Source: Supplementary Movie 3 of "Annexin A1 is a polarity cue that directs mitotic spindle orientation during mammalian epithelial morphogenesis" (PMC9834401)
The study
The authors work with human MCF-10A mammary epithelial cells and mouse mammary cell cultures. They study LGN, a protein of the machinery that orients the mitotic spindle, and test whether the membrane-associated protein Annexin A1 (ANXA1) has a role in cell division.

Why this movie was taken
It is one of several live recordings comparing GFP-LGN in control and ANXA1-knockdown cells; this one is a knockdown cell. Clonal MCF-10A cells stably expressing GFP-LGN (green) were transfected with an siRNA against ANXA1 (si-ANXA1#1) for 72 h. DNA is stained with Hoechst (magenta). Single panel; each frame is a maximum intensity projection of 40 planes 0.6 µm apart, from a widefield DeltaVision microscope, deconvolved. The printed clock runs from 0.0 to 50.0 min over 21 frames, which implies 2.5 min per frame, although the supplement states 3 min. Scale bar 5 µm. Neighbouring cells are partly in view.

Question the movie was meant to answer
Where is GFP-LGN in the cell over time as an ANXA1-depleted cell goes through division?

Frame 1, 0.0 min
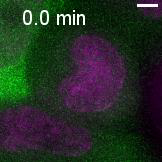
The central MCF-10A cell has not yet entered visible mitosis. Its Hoechst-stained chromatin still fills one large, indented nucleus about 18 µm long, with a few denser patches but no separate chromosomes. The size would suit a G2 cell or very early prophase, though one frame cannot settle that, and the indentation may be where the centrosomes sit.

GFP-LGN is faint and diffuse in the cytoplasm, weaker over the nucleus, with no enrichment along the cell edge. From other work, LGN is mostly cytoplasmic in interphase. In mitosis, GDP-bound Gαi, anchored in the plasma membrane, recruits LGN, which binds NuMA and through it dynein. Dynein pulls on astral microtubules, so LGN concentrated at two opposite cortical regions can position and orient the spindle. In an epithelium this helps decide whether both daughters stay in the layer.

ANXA1, a membrane-associated protein, has been targeted by siRNA for 72 h, so the test is whether LGN still reaches the cortex and forms two facing, stable crescents. This frame is the baseline and says nothing yet about a defect. A neighbour is much brighter, probably from uneven expression or cell thickness, so position within this cell matters more than brightness between cells.

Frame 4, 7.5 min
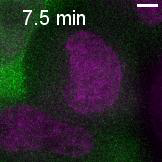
The nucleus is being remodelled, probably on the way into mitosis. Its deep indentation, still present at 2.5 min, becomes shallow by 5.0 min and nearly flat by 7.5 min, while the neighbouring nucleus keeps its elongated shape and place. A fold that opens within about 5 min suggests that the forces shaping the nucleus, or the stiffness of its lamina, have changed. In other cells, prophase kinases loosen the lamina and its cytoskeletal links as cells round up. Nuclear rotation could also hide the fold in a projection, and the long axis of the outline does turn steadily over these frames.

The chromatin is now more even, with the earlier dense patches less distinct, but its fine grain has not changed. No separate chromosomes are resolved, so neither condensation nor nuclear envelope breakdown can be called yet.

GFP-LGN remains diffuse, with no cortical crescent. That is expected before mitosis and does not yet point to an ANXA1 effect. The cytoplasm looks dimmer, but GFP drops in every cell in one step between 5.0 and 7.5 min, as a change of display level would do, so neither bleaching nor loss of LGN needs to be invoked.

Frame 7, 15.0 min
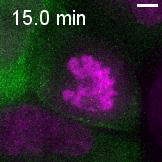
The cell has entered mitosis and is now in prometaphase. Its chromatin turns mottled at 10.0 min, resolves into condensed, ragged-edged chromosomes by 12.5 min, and by 15.0 min has drawn in from about 19 to 13 µm as a brighter, open C. The smooth nuclear outline is lost between 10.0 and 12.5 min, so the envelope probably broke down then, though no envelope marker confirms it. The C probably surrounds the forming spindle, as prometaphase chromosomes do in other cells while microtubules capture them.

The nuclear fold returned at 10.0 min, so its flattening was transient; rotation or changing centrosomal forces fit better than lasting lamina loosening.

GFP-LGN now shows a thin, punctate line along the edge facing the elongated neighbour, possibly its first cortical recruitment. However, the cell also looks more sharply bounded and its cytoplasm slightly brighter, so rounding could steepen this edge and concentrate signal in projection. No clear opposing crescent is visible, but it is too early to call that an ANXA1 defect.

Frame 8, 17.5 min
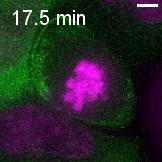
The chromosomes are congressing, taking the cell from open prometaphase toward metaphase. In 2.5 min the C has closed and its hollow has filled, leaving a brighter mass of about 10 by 12 µm. Kinetochore capture and motor-driven transport probably gather the chromosomes this way. Lobes still project on the side toward the elongated neighbour, so alignment is incomplete and no clean plate yet defines the spindle axis.

The cell is also rounding: its outer side has drawn in by roughly 1.5 µm, and the dark gap beside the elongated neighbour has widened. GFP-LGN now follows this retracting side as a patchy arc, curving around the corner from the edge where it was first seen. Rounding steepens the membrane and could add signal, but the arc's uneven extent makes genuine cortical recruitment likelier than before. LGN evidently can reach the cortex in this si-ANXA1-treated cell.

On the opposite side, a punctate band has brightened where the cell meets its bright neighbour. It could be the facing crescent, but the neighbour's own GFP-LGN prevents a firm assignment.

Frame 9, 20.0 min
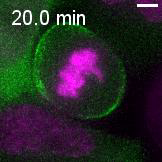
The cell has polarized its cortex for spindle positioning: within 2.5 min GFP-LGN has gathered into two arcs on opposite sides. The arc beside the bright neighbour is now separated from it by a thin dark line, so it belongs largely to this cell, resolving the earlier doubt. LGN can therefore become bilateral despite si-ANXA1 treatment, although knockdown efficiency in this cell is unknown and the arcs may not last.

The chromosomes have compacted into a rough plate about 13 by 6 µm, seen nearly edge-on. One arm still trails toward the arc on the free side, so this is late prometaphase. The plate's ends point to the two LGN-poor gaps and its faces to the arcs, so the inferred spindle axis roughly matches LGN. In cultured mammalian cells, a Ran-GTP gradient from the chromosomes excludes LGN-NuMA from nearby cortex (PMC5681225), which could shape these gaps.

The cell is rounding but is still oval, about 23 by 19 µm, its free side having retracted by 2 to 3 µm. The arcs cap the two ends of this long axis and the plate lies across it, so cell shape and LGN would favour the same spindle axis here. Rounding sharpens the whole rim, but cannot easily explain two facing arcs with gaps.

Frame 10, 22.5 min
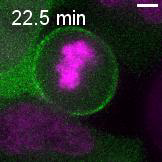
The spindle is probably being moved and turned while the last chromosomes align. The arm that trailed toward the free side has mostly merged into the plate, leaving faint chromatin there, but the plate remains lumpy, so this is still late prometaphase. The plate has also moved nearly 2 µm, mainly along its own length, and tilted by roughly 10°. One end now lies much nearer the cortex than the other, a larger shift than the neighbouring nucleus shows. Uneven dynein pulling on astral microtubules could do this; continued rounding, with the free side in by another 1.5 µm or so, could contribute.

GFP-LGN remains at the cortex on both sides, but less sharply divided. The free-side arc extends faintly into one former gap while the other stays weak, and the opposite arc has dimmed near the approaching plate end. Chromosome-driven clearing could explain that dimming, but not the filled gap. The bright neighbour again overlaps part of the contact arc, so its strength is uncertain. One interval cannot tie this to ANXA1 loss.

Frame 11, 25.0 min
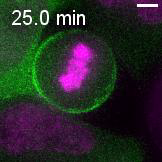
The chromosomes are nearing metaphase alignment while cortical LGN is redistributed around them. The plate's broad end has narrowed from roughly 8 to 5 µm and the faint chromatin on the free side is no longer visible, so stragglers have probably congressed. The plate remains thick and bent at its other end, so full alignment is not certain.

GFP-LGN no longer forms two separate arcs. It has strengthened along the contact side and filled the gap near the elongated neighbour, joining the free-side arc in a horseshoe. Its opening lies beside the plate end nearest the cortex (about 3 µm, versus 5 µm at the other end), where signal has faded; the faint extension noted there at 22.5 min did not last. Distance-dependent Ran-GTP clearing could explain this one-sided gap. Weakened LGN confinement after ANXA1 loss is another possibility, but needs persistence and controls.

Rounding seems nearly finished, with the cell almost circular at about 20 µm, which may sharpen the whole rim but not make the gap.

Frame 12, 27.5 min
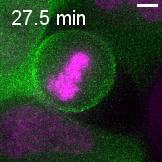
The spindle has probably swung back across the cell. The plate slid about 2.5 µm, mostly along its own length, while the cell outline and neighbouring nucleus barely moved. This reverses the earlier drift: the end that lay about 3 µm from the cortex is now about 4.5 µm away, and the other end has closed to roughly 2 µm. The move ran toward the closed base of the LGN horseshoe, as expected if LGN-bound dynein pulled harder there, though neither dynein nor microtubules are imaged.

GFP-LGN is shifting too. A thin line has returned near the vacated plate end, while the cortex at the approached corner beside the elongated neighbour has thinned by about a third. That pairing fits chromosome-dependent clearing, but only weakly, because the free-side arc facing the plate's flat side has dimmed even more. The GFP background rises over all cells in this frame, so contrast with the cytoplasm is the fairer guide.

A faint chromatin lobe now projects toward the bright neighbour, so the alignment inferred at 25.0 min was premature, unless the plate has tilted in depth. Drift alone does not point to ANXA1 loss: in a control cell of this study the plate also shifts by about 4 µm between frames, but along the spindle axis, between two LGN crescents that stay in place.

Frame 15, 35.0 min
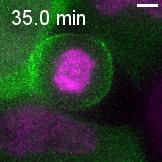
The LGN pattern has turned over, and the spindle has then probably tipped toward the viewing axis. The lobe beside the bright neighbour merges into the plate by 30.0 min. Over the same frames the cortex beside the elongated neighbour loses most of its GFP-LGN, while an arc builds at the opposite corner of the free side, strongest at 32.5 min. The opening of the horseshoe has thus moved from one plate end to the other, and the strongest free-side LGN now faces a plate end rather than an inferred spindle pole. In a control cell of this study, LGN crescents faced the spindle poles throughout metaphase and the cortex by the plate ends stayed nearly bare.

At 30.0 min the empty cortex lies by the nearer plate end, only 2 µm away, as chromosome-dependent clearing predicts. By 32.5 min the plate has moved back and turned about 10°, its ends now equally far from the cortex, yet LGN remains lopsided. Slow exchange or another cortical cue must then be involved.

At 35.0 min the plate appears as a dimmer disc about 9 by 11 µm with a bright band along one edge. A plate tilted toward face-on fits this better than scattering, though early anaphase seen end-on cannot be excluded. The control plate broadened only from about 4 to 5 µm just before anaphase. Weaker spindle anchoring after ANXA1 loss is one possible explanation, but spindle poles are not imaged and LGN above or below is hidden.

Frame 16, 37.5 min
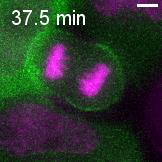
The cell has committed to anaphase: its sister chromatids have parted into two compact masses, each about 9 µm long, with centres roughly 10 µm apart. In other cells, APC/C-triggered separase cuts cohesin, then shortening kinetochore fibres and an elongating spindle separate the sets. Such a gap within one interval suggests that anaphase began soon after 35.0 min, or that the disc seen then already held overlapping sets; a control cell of this study opens an even wider gap within one frame. The spindle now lies largely in the imaging plane, so any tipping was transient or smaller than I inferred.

The cell has lengthened from about 20 to 23 µm along the division axis, and shallow indentations between the masses probably mark early furrowing.

GFP-LGN still forms a broad arc behind the contact-side set, partly blended with the neighbour. On the free side it sits on the flanks of the future daughter, close to where the furrow is starting, and is almost absent at its pole. In the control cell at this stage, LGN ran continuously around the pole of the better-resolved daughter. The off-pole placement, with the sets about 25° from parallel, could reflect poorly focused pulling after ANXA1 loss, but one cell of each kind cannot show that.

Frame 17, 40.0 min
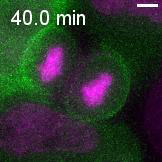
The cell is in late anaphase and its cleavage furrow has ingressed. A deep cleft now cuts in between the chromatid sets on the side away from the elongated neighbour, and the cytoplasmic GFP dims by about a quarter along a seam crossing the whole cell, where at 37.5 min it was even. Actomyosin contraction is the likely cause. The daughters are probably still joined by a narrow bridge, which this projection cannot resolve.

The sets keep moving apart. Their centres are now roughly 12 µm apart, up from 10, and the cell has lengthened to about 25 µm. The free-side set keeps the same clearance from its cortex, so much of the separation probably reflects spindle elongation (anaphase B) within a stretching cell: midzone sliding, cortical dynein pulling, or both.

GFP-LGN has redistributed on the free side. The separate flank arcs have given way to a fainter, more continuous crescent around the daughter's outer end, behind its chromatids, while the contact-side arc persists. The uneven free-side placement at 37.5 min was therefore at least partly transient, weakening my suggestion of poorly focused pulling after ANXA1 loss. The sets are also closer to parallel, about 17° apart. Polar LGN could support late spindle pulling, but its arrival here does not prove it does.

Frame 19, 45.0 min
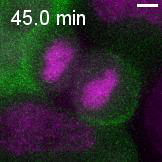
The cell has moved from anaphase into early telophase: chromosome separation has stopped and chromatin is probably decondensing. The two sets stay about 12 µm apart throughout, while each swells from roughly 9 to 10-11 µm long and its Hoechst signal drops and softens. Neighbouring nuclei do not fade with them, so bleaching is an unlikely explanation. In other cells, falling Cdk1 activity and phosphatases drive this change as the envelope re-forms, though no envelope marker shows that here.

The free daughter's outer end advanced about 2 µm, mostly by 42.5 min, farther than its chromatin, so this extension no longer reflects spindle elongation; furrowing pressure or early respreading could cause it. The indentation beside the elongated neighbour has widened and deepened, probably through actomyosin constriction, but abscission is not resolved.

GFP-LGN still lined the free daughter's outer end at 42.5 min. By 45.0 min it persists mainly on the flank toward the elongated neighbour, and the contact-side arc is diffuse. Cortical LGN may be dispersing as mitosis ends, which need not reflect ANXA1 loss.

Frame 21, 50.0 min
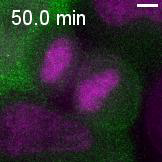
The daughters are leaving mitosis: their chromatin is re-forming nuclei, and LGN is coming off the cortex. Both chromatin masses have become smoother ovals, the free daughter's notch has largely filled in, and each has lengthened to roughly 11-12 µm with dimmer, softer Hoechst staining. Their centres remain about 12 µm apart, so the spindle is no longer separating them. This fits telophase decondensation, though envelope closure and abscission cannot be seen.

The last distinct GFP-LGN arc, on the free daughter's flank, thins by 47.5 min and is essentially diffuse by 50.0 min, supporting the dispersal suspected earlier. What releases LGN is not shown. Loss of Cdk1 phosphorylation is not a simple answer, at least for its partner NuMA, because Cdk1 restrains cortical NuMA in metaphase (PMC6240335). That flank has also lost its sharp border with the elongated neighbour, so flattening could contribute to the fading.

This si-ANXA1 cell therefore recruited LGN to both sides and completed chromosome segregation. Its most suggestive abnormality was that LGN left the pole-facing position before anaphase, moving round to the cortex beside one plate end and then the other. A control cell of this study kept two pole-facing crescents until anaphase although its plate also drifted, so the unstable LGN pattern is more telling than the drift. LGN also leaves the cortex in the control after division, so the final dispersal looks normal.

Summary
Cortical LGN, held by Gαi and bound to NuMA-dynein, helps pull on astral microtubules to position the spindle (known from other work; only LGN and DNA are imaged here). At 0.0 min this si-ANXA1 MCF-10A cell had an intact, indented nucleus and diffuse GFP-LGN. Chromosomes condensed from 10.0 to 15.0 min, and the envelope probably broke down by 12.5 min. As the cell rounded, LGN appeared on one edge at 15.0 min and formed two facing arcs by 20.0 min, roughly facing the inferred spindle poles. The pattern did not hold: by 25.0 min LGN formed a horseshoe open beside one plate end, and by 32.5 min the opening had moved to the other plate end. From 22.5 to 32.5 min the plate drifted back and forth. It looked nearly face-on at 35.0 min, then anaphase was evident at 37.5 min. By 40.0 min the chromatid sets were about 12 µm apart and the furrow had ingressed. By 45.0 min chromatin was decondensing, and by 50.0 min LGN was diffuse again. Abscission was not seen.

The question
The movie answers this partly. GFP-LGN is diffuse before mitosis (0.0 min), patchy at the cortex in prometaphase (15.0-17.5), bilateral and pole-facing at 20.0, and spread into a horseshoe at 25.0 that includes the cortex facing one plate end. By 32.5 the strongest free-side LGN faces the other plate end. In anaphase it lies behind the contact-side chromatids but on the flanks of the free side (37.5), becomes a faint polar crescent there at 40.0, and disperses by 50.0. A control cell of the same study forms two crescents at the spindle poles by 15.0 min on its own clock, and they stay there, with nearly bare cortex at the plate ends, until anaphase. ANXA1-depleted cells can therefore recruit LGN to the cortex, but this one did not keep it facing the poles. Two other knockdown cells also lack a stable pair of facing crescents, one with LGN on one side early and the other with it spread around much of the rim. The bright neighbour obscures the contact-side arc, projection hides LGN above and below, and GFP display levels step at 7.5, 27.5 and 45.0 min, so brightness cannot be compared across those times. A few cells, without rescue, cannot prove that ANXA1 loss is the cause.

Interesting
First, the plate drifted mainly along its own length and reversed between 25.0 and 27.5 min, while the cell outline barely moved. A control plate also moved by about 4 µm between frames, but along the spindle axis. The direction of drift, rather than drift itself, may be what differs; sideways pulling by misplaced LGN could do this. The movement is fairly certain, the cause is not. Imaging tubulin and NuMA in control, knockdown and siRNA-resistant rescue cells, with dynein inhibited acutely, would test it.

Second, the LGN-poor cortex lay by the nearer plate end at 25.0 and 30.0 min, as Ran-GTP clearing predicts, yet the pattern stayed lopsided at 32.5 min when both ends were equally far from the cortex. Clearing may therefore act with a delay, or cell contacts may contribute. Confidence is low to moderate. FRAP of GFP-LGN, and Ran perturbation in isolated and contacting cells, would separate these.

Third, the plate looked face-on at 35.0 min, yet the chromatid sets separated largely in the imaging plane by 37.5 min. The control plate broadened only slightly before anaphase. The spindle may tip and recover, or the disc may have been misaligned chromosomes or early anaphase. This cell also took about 25 min from probable envelope breakdown to visible anaphase, against about 17 min in the control, which may reflect a checkpoint delay. Confidence is low with one cell of each. Faster three-dimensional imaging of spindle poles and kinetochores would decide.

